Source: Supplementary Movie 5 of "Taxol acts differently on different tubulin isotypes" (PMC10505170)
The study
The authors assemble microtubules from purified tubulins of defined isotype and test in vitro how isotype and the drug taxol affect microtubule stability and kinesin-driven gliding.

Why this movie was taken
It is a gliding assay with microtubules made of two kinds of segment. No cells are filmed. Recombinant human α1β3 microtubules (β3, green) and porcine brain microtubules (PB, mixed isotypes, magenta) were assembled separately in 10 µM taxol, mixed and left overnight to join end to end; unjoined ones may also be present. Each kind carries about 5% fluorescent brain tubulin as a tracer. They move over a surface coated with full-length Drosophila kinesin-1, which is not labelled. Left panel: 2 mM ATP. Right panel: 2 mM ATP plus 2 mM ADP. Fluorescence imaging at room temperature, typically one frame every 5 s; the printed clock runs from 00:10 to 05:00 (read as min:s). Scale bar 20 µm.

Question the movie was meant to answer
How do microtubules made of joined β3 and brain tubulin segments move and what shapes do they take, and does added ADP change this?

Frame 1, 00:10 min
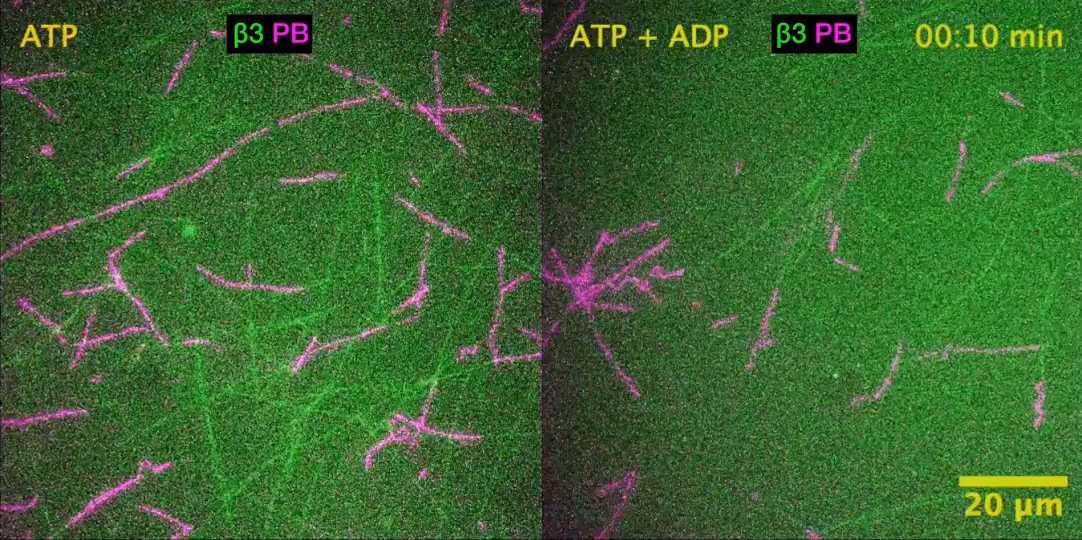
Surface-bound kinesin-1 drives this cell-free system: the motors are held on the glass while their heads are free to step along microtubules. Each head hydrolyses ATP as it walks toward the plus end, so the microtubule is pushed along with its minus end leading. Many motors share one filament, so a difference in speed or grip between its β3 and brain segments could compress, stretch or bend it. Isotypes differ most in their C-terminal tails, near where kinesin binds, and taxol may stabilise their lattices unequally. Added ADP competes for the heads' nucleotide pocket and favours a weakly bound state, so it should slow stepping and loosen attachment.

At 00:10 the brain tubulin forms distinct rods, mostly 5–20 µm long, with a much longer gently curved run under ATP. Some rods cross or meet at angles, and a star-like cluster lies in the ADP field, probably bundled or tangled microtubules. β3 microtubules are long, faint threads against a strong haze, probably partly unpolymerised labelled tubulin. A few threads seem to continue from brain segments, as at one arm of the ATP-side cluster, which fits end-to-end joining, but overlap could look the same. Only shared movement will show which are joined; one frame cannot reveal gliding.

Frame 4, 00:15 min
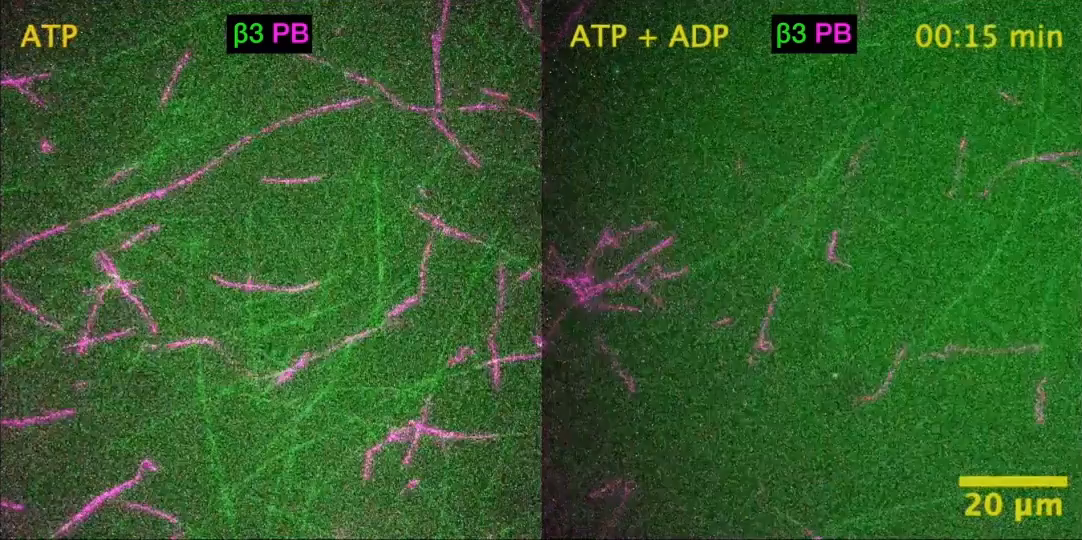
Under ATP, surface kinesin-1 is now visibly propelling microtubules. Several free brain-tubulin rods slide lengthwise by about 2–3.5 µm in 5 s, or roughly 0.4–0.7 µm/s, within the usual range for this motor. Neighbours travel in different directions because each filament's polarity sets its course over the randomly attached motors. Gliding also sorts contacts from joints: where two rods met in a corner near the panel's inner edge, both advance to form a cross, while a side branch there moves away. These were overlapping microtubules, not joined ones.

With added ADP, most rods and the starburst cluster barely shift, typically by less than 1 µm. This fits ADP occupying kinesin's nucleotide pocket and slowing the stepping cycle, but two frames cannot exclude pinned filaments. Their brain-tubulin signal fades, possibly from defocus or bleaching, so it does not establish detachment or disassembly.

Some β3 threads keep their paths, but sliding along their length would be hard to see, so their motion and joining remain unresolved.

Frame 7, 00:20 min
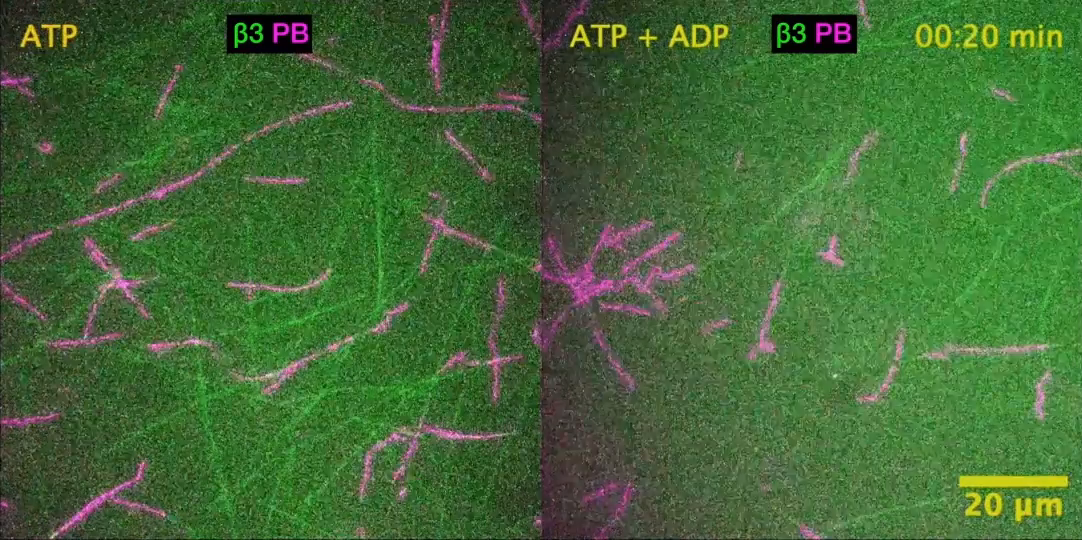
Kinesin-1 under ATP keeps pushing microtubules along at an unchanged pace: a short straight brain rod in the upper middle slides lengthwise about 3 µm again, and the far end of the long curved run advances similarly along its own track. The gently bowed central rod moves forward while its leading tip turns. In gliding assays, such turns arise because a free tip fluctuates until the next motor captures it, so this bend need not reflect any isotype mismatch. Near the top, an apparently continuous upright and diagonal pair separates, leaving a gap, so these were probably two microtubules in passing contact.

With ADP, the cluster keeps its branched form and most rods move about 1.5 µm or less, supporting slower stepping without excluding pinning. Brain-tubulin signal recovers along the same rods, so the earlier fade was mainly defocus, not bleaching, detachment or disassembly.

Several β3 threads hold their paths; no β3–brain junction is yet clearly seen moving as one.

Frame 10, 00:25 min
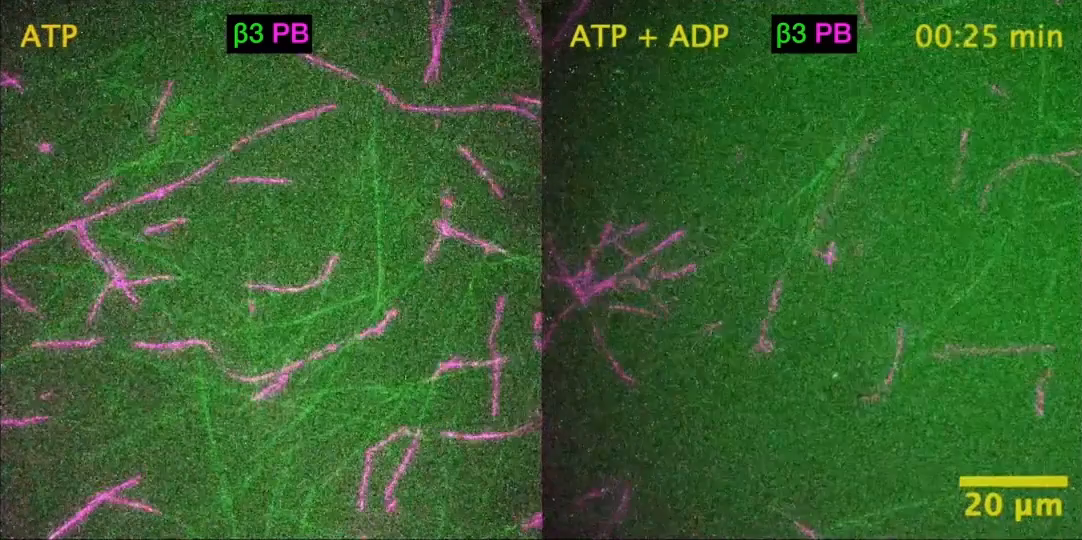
Under ATP, surface kinesin-1 propels both short rods and long, curved microtubules at about the same pace. The short upper-middle rod and the end of the long curved run each advance about 3 µm, as expected when speed is set by each motor's stepping rate and not by how many motors share the load. The S-shaped microtubule left of centre slides along its own bends, its two visible ends advancing about 2–2.5 µm together. They therefore probably belong to one filament, although its connecting span now shows brain tubulin, so this is not yet a β3–brain joint.

An arm of the ATP-side cluster glides out to meet the long run, while the lower-right corner opens as its horizontal rod slides away from its neighbours; these were probably contacts.

With ADP, the cluster and the long horizontal rod shift only about 1 µm, again consistent with slowed motors. Brain signal dims again along intact outlines, so focus or illumination is likelier than disassembly.

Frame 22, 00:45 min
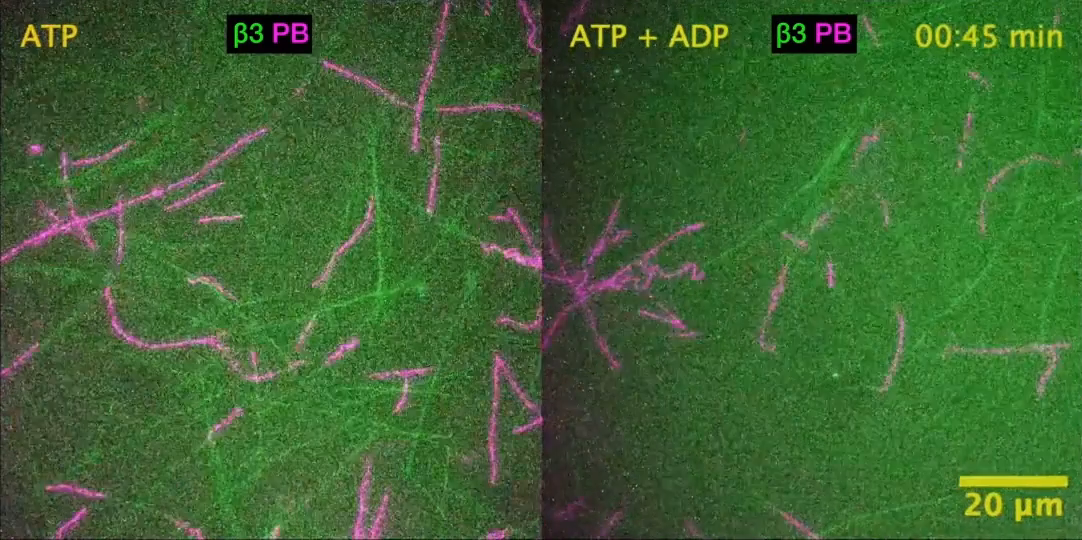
Under ATP, kinesin-1 keeps filaments gliding and is pulling the tangle apart: one arm crosses the long run, another moves away as a wavy rod, so its members were probably overlapped, not fused. The long run's free end and the S-shaped microtubule's leading tip each travel roughly 12–14 µm in 20 s (0.6–0.7 µm/s). The S filament's bright front lengthens while its dim bend stays in place, so filament probably feeds through a poorly held spot; this is not a travelling β3 segment. A short rod separates from its rear, more likely a passing neighbour than a break.

With ADP, motors are slowed, not stopped. The arc slides along its curve and cluster arms shift, about 3–5 µm in 20 s, roughly a third of the ATP speed, which argues against general pinning. One cluster arm becomes wavy. Its front gains less than 1 µm, and a β3 thread continues from that front toward the β3 bundle. Motors are probably pushing the brain segment against a slower β3 segment joined ahead of it, though a pinned front would look similar.

A β3 end under ATP extends past the upright thread it met by about 6 µm in 20 s (0.3 µm/s), the first visible β3 gliding and about half the brain-tubulin pace.

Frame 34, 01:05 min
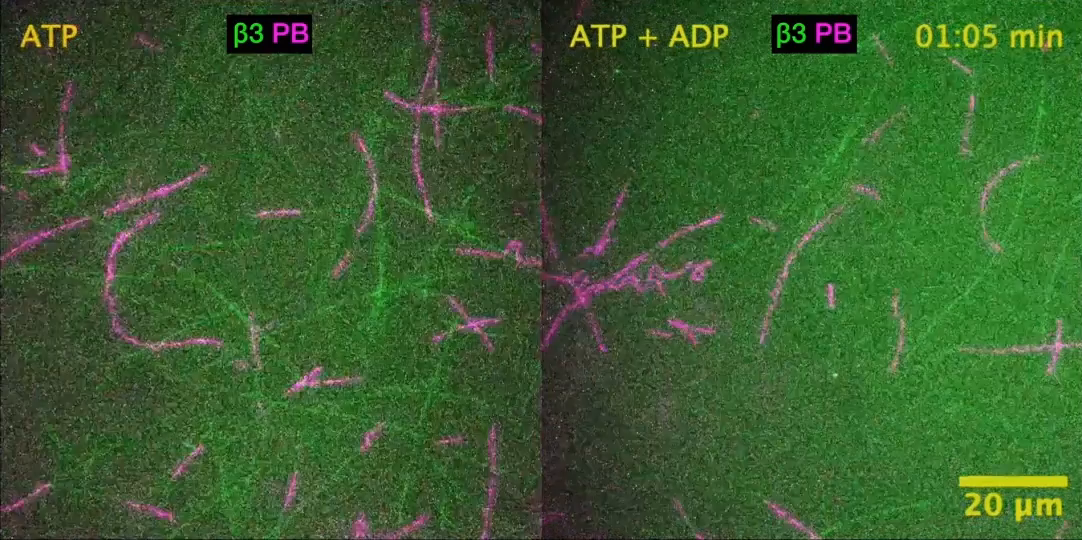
Under ATP, kinesin-1 keeps each filament on its own track, and further apparent connections prove to be contacts. The S-shaped filament's upper end climbs about 10 µm in 20 s while its rear withdraws along the same bends. A short rod gliding the opposite way meets that tip, making a C-shaped figure that is two microtubules, not one growing longer. The long run opens a gap, probably as overlapped filaments part, though a broken joint is possible. A small rod folds into a hook, then straightens and moves on, so such bends can be transient.

The curved central rod and a shorter one behind it travel about 12 µm in file, roughly keeping their gap. A dim β3 segment might link them, but equal speeds would also do this.

With ADP, rods and the arc advance about 4–5 µm, but the wavy arm's front only about 2 µm, with the β3 thread still continuing from it. The arm coils tighter, as expected if motors drive the brain segment faster than the β3 segment ahead of it can move.

The β3 end gliding past the upright thread creeps on only about 2–4 µm in 20 s, again far slower than brain tubulin.

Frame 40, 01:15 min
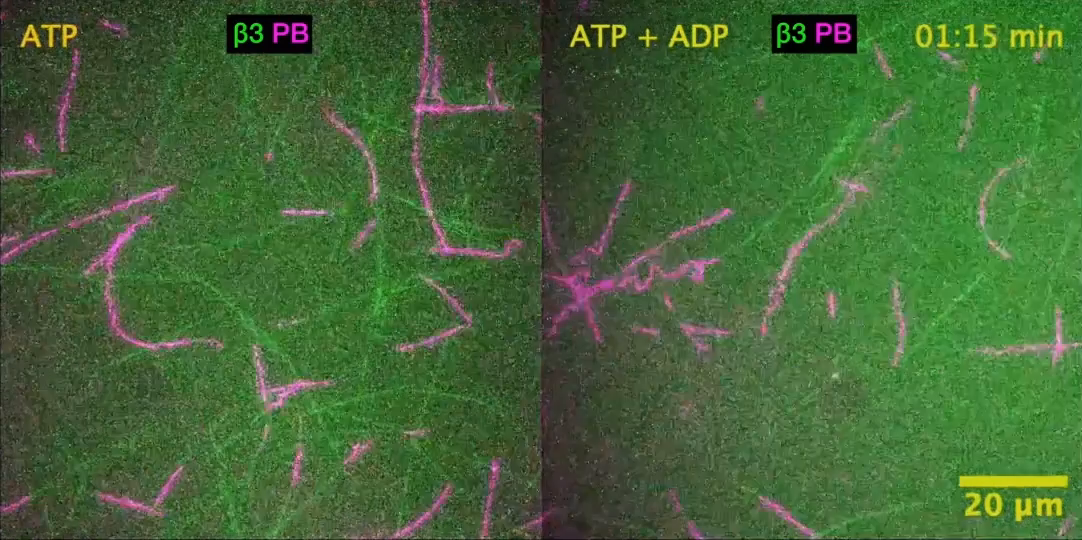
Under ATP, kinesin-1 keeps gliding filaments over one another, dissolving contacts and making new ones. The crossed brain rods on the inner side slide into a V, while the upright and hooked rods beside them, separate before, now meet as an L. The hooked rod's front advances about 5 µm while its loop stays put and opens, so motors probably draw slack filament through it; brain tubulin alone can bend this way. A branch now leaves the C-shaped figure, supporting two filaments.

The central rod and its follower advance about 7 µm with an unchanged gap around the same bend, modestly favouring a dim link. A better candidate β3–brain joint is the upright rod left of centre: a curved β3 thread still appears to meet its rear after it slides about 6 µm, though crossing remains possible.

With ADP, filaments move only 2–3 µm. One short rod beyond the cluster disappears, perhaps detached through weaker motor binding, but a single loss proves little.

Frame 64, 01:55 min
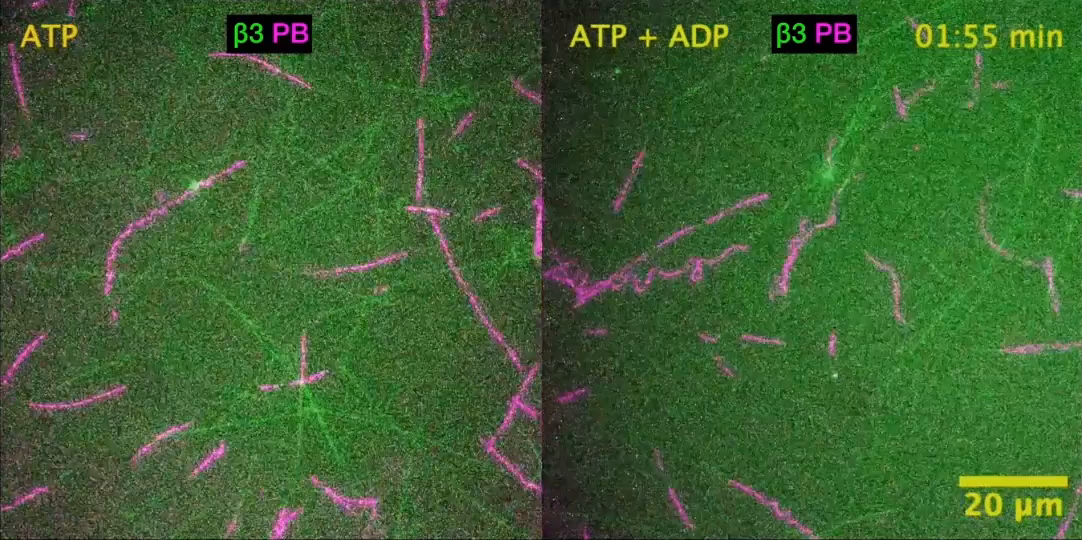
Kinesin-1 under ATP keeps each brain-tubulin filament on an independent course at about 0.6–0.7 µm/s: the long inner filament's tip advances about 25 µm in 40 s. The short follower veers away from the curved central rod, so my suggested dim link between them was wrong. The candidate joint left of centre also weakens, because the rod cluster disperses while the curved β3 thread slides on along its own line. The hooked rod straightens as it glides off, so its bend was elastic.

A better joint now appears: an upright β3 thread carries a small brain-tubulin tip at its front, and tip and β3 travel together at about 0.44 µm/s from 01:25. This is slower than brain rods, so the β3 behind the tip probably brakes it.

With ADP, slowed motors move the long cluster arm and several rods 6–8 µm (about 0.2 µm/s). The starburst is losing arms, so at least some were contacts. The wavy arm's front, still continued by β3, moves only about 5–6 µm. The central filament's rear advances while its front crumples beside a β3 bundle, probably because motors push brain tubulin against something slower. The bright, blurred β3 knot there may be a passing aggregate.

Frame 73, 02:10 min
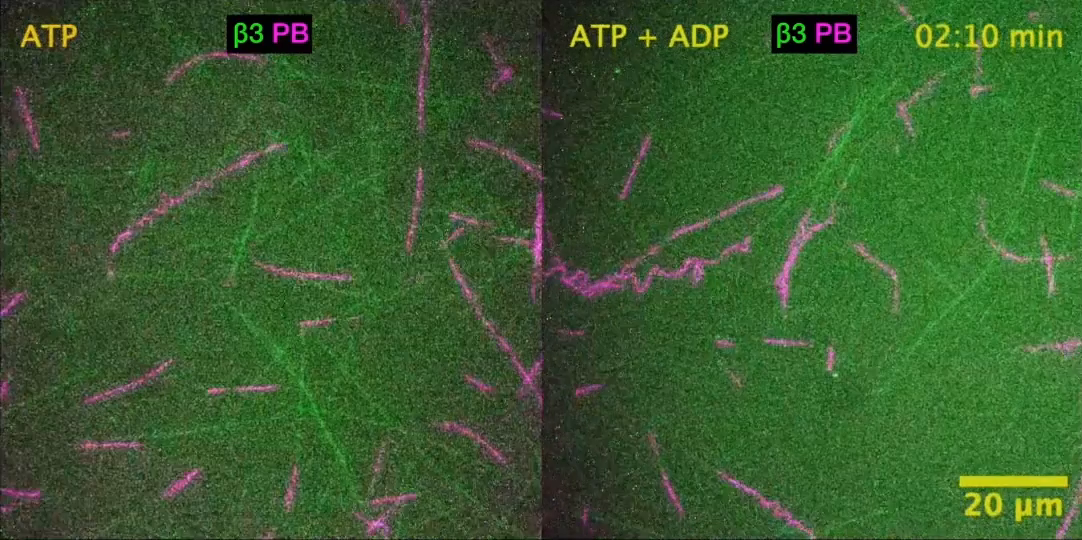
Kinesin-1 under ATP keeps breaking up contacts: the T near the inner edge comes apart as its upright and long diagonal members slide about 8 µm in 15 s. Brain rods also leave the β3 focus, one sliding about 9 µm sideways while another turns nearly 90°, and they do not drag the β3 threads along, so the focus was probably overlap. The diagonal β3 thread's rear end withdraws along its own line at roughly 0.3–0.4 µm/s, so β3 is gliding, at about half the brain pace. The brain-tipped β3 thread also keeps sliding with its tip in front. The sideways rod carries a dim gap near its front, making it a new joint candidate, though no clear β3 signal fills that gap and two rods in file would look alike.

With ADP, motors still move most filaments only 2–5 µm. The wavy arm's front is not fixed: it creeps about 1–1.5 µm, half as far as the straight arm beside it. The β3 knot disappears, which weakens my idea that it holds the crumpled filament. That filament's far end shifts outward; motors do not reverse, so a second filament gliding the other way is probably emerging from the crumpled stretch.

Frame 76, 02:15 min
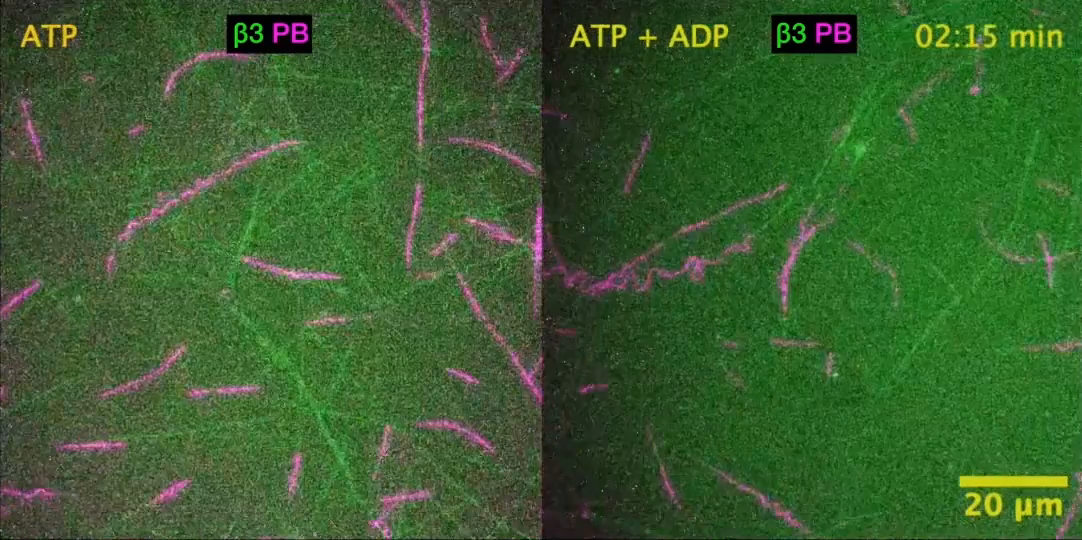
Kinesin-1 under ATP drives brain filaments past β3 threads that move more slowly. Most brain rods advance 2–3.5 µm in 5 s, and the near-horizontal central rod just reaches the upright β3 thread without displacing it sideways. That thread's small brain tip meanwhile slides nearly 2 µm along its own line, with β3 directly behind it. The diagonal β3 thread keeps its path, and its rear shifts only a micrometre or two, too little to judge in one step.

The sideways rod moves about 3.5 µm with its front and rear parts together, but brain signal now nearly fills its gap, favouring uneven labelling over a β3 joint. Two upright rods on the inner side advance about 3 µm with their roughly 6 µm gap preserved. Faint β3 signal now lies in that gap, so a β3 link is possible, but filaments moving in file would look the same. Beside them, two touching rods separate in opposite directions.

With ADP, slowed motors move rods only about 1–2 µm, and the wavy arm stays buckled. A bright β3 knot is visible again, but several micrometres from its last site, so it is probably a drifting aggregate and not what crumpled the central filament.

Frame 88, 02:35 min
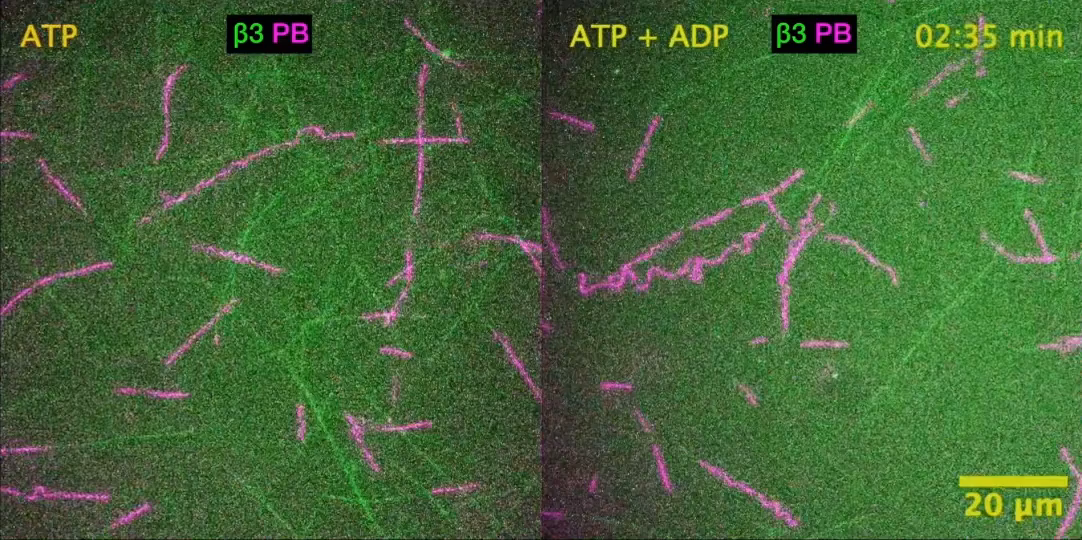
Kinesin-1 under ATP now moves a probable brain–β3–brain filament. The two upright rods on the inner side slide about 12 µm in 20 s (0.6 µm/s) and keep their 6 µm gap even as the leading rod bends off the straight course. β3 signal fills the gap and travels with it at each step, so a short β3 segment probably links them, and at this length it does not slow or buckle the brain segments noticeably. Other brain rods cross this pair without displacing it. The central rod glides past the upright β3 thread, which keeps sliding along its own line.

The long rod develops a small kink near its front while the tip continues about 5–8 µm beyond. Motors have probably pushed filament against a briefly held point.

With ADP, slowed motors move rods about 4–5 µm. The wavy arm's front creeps forward about 3–4 µm, and the β3 thread continuing from it recedes in step, as a brain segment following a joined β3 segment would. One short rod swivels, then vanishes although its neighbours look sharper, suggesting that it was held by few motors and detached, as weakened binding would favour.

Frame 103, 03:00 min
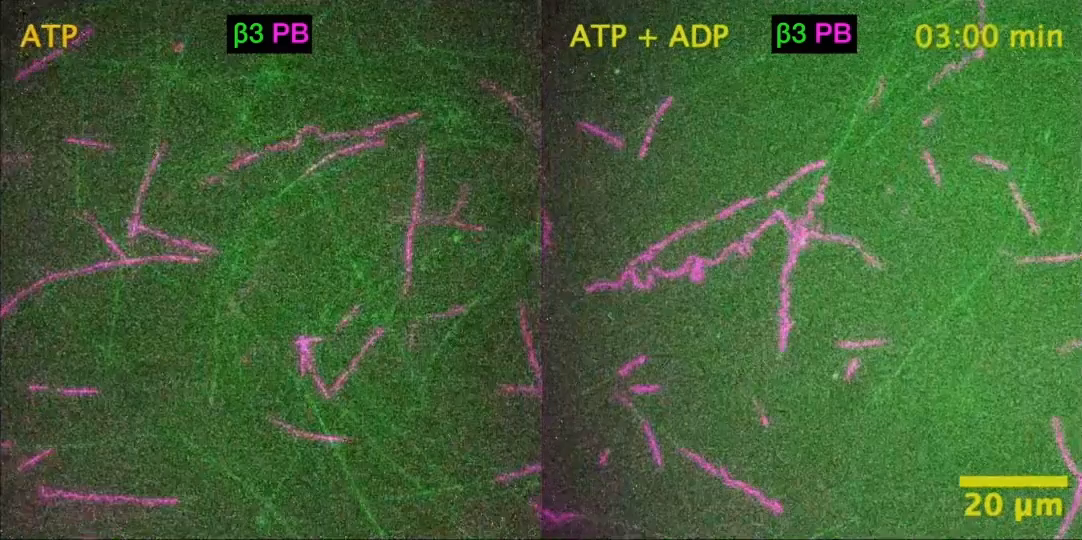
Kinesin-1 under ATP feeds two brain filaments through bends that stay fixed on the surface. The long rod's front and rear each advance about 12–13 µm in 25 s while its kink stays put, and the lower-left rod's knot ends up near its rear as its front moves similarly far. Because each bend stays behind as filament passes through, it probably marks a local surface obstacle or poorly held span, not an isotype joint.

The paired rods slide about 15 µm and turn diagonally one after the other. β3 signal still filled their roughly 6 µm gap at 02:50, which strengthens the case for a moving β3 link.

The curved central rod fades from its leading end while its rear keeps gliding, then almost vanishes. Its front probably lifts off a motor-poor patch before the rest follows, so detachment also occurs without added ADP.

With ADP, motors move most filaments 4–7 µm. The long straight cluster arm carries two short gaps in its brain signal that move with it at 0.2 µm/s and keep β3 signal, so it probably contains short β3 segments yet stays straight. The wavy arm stays buckled. The hooked pair beyond the cluster separates, showing another contact.

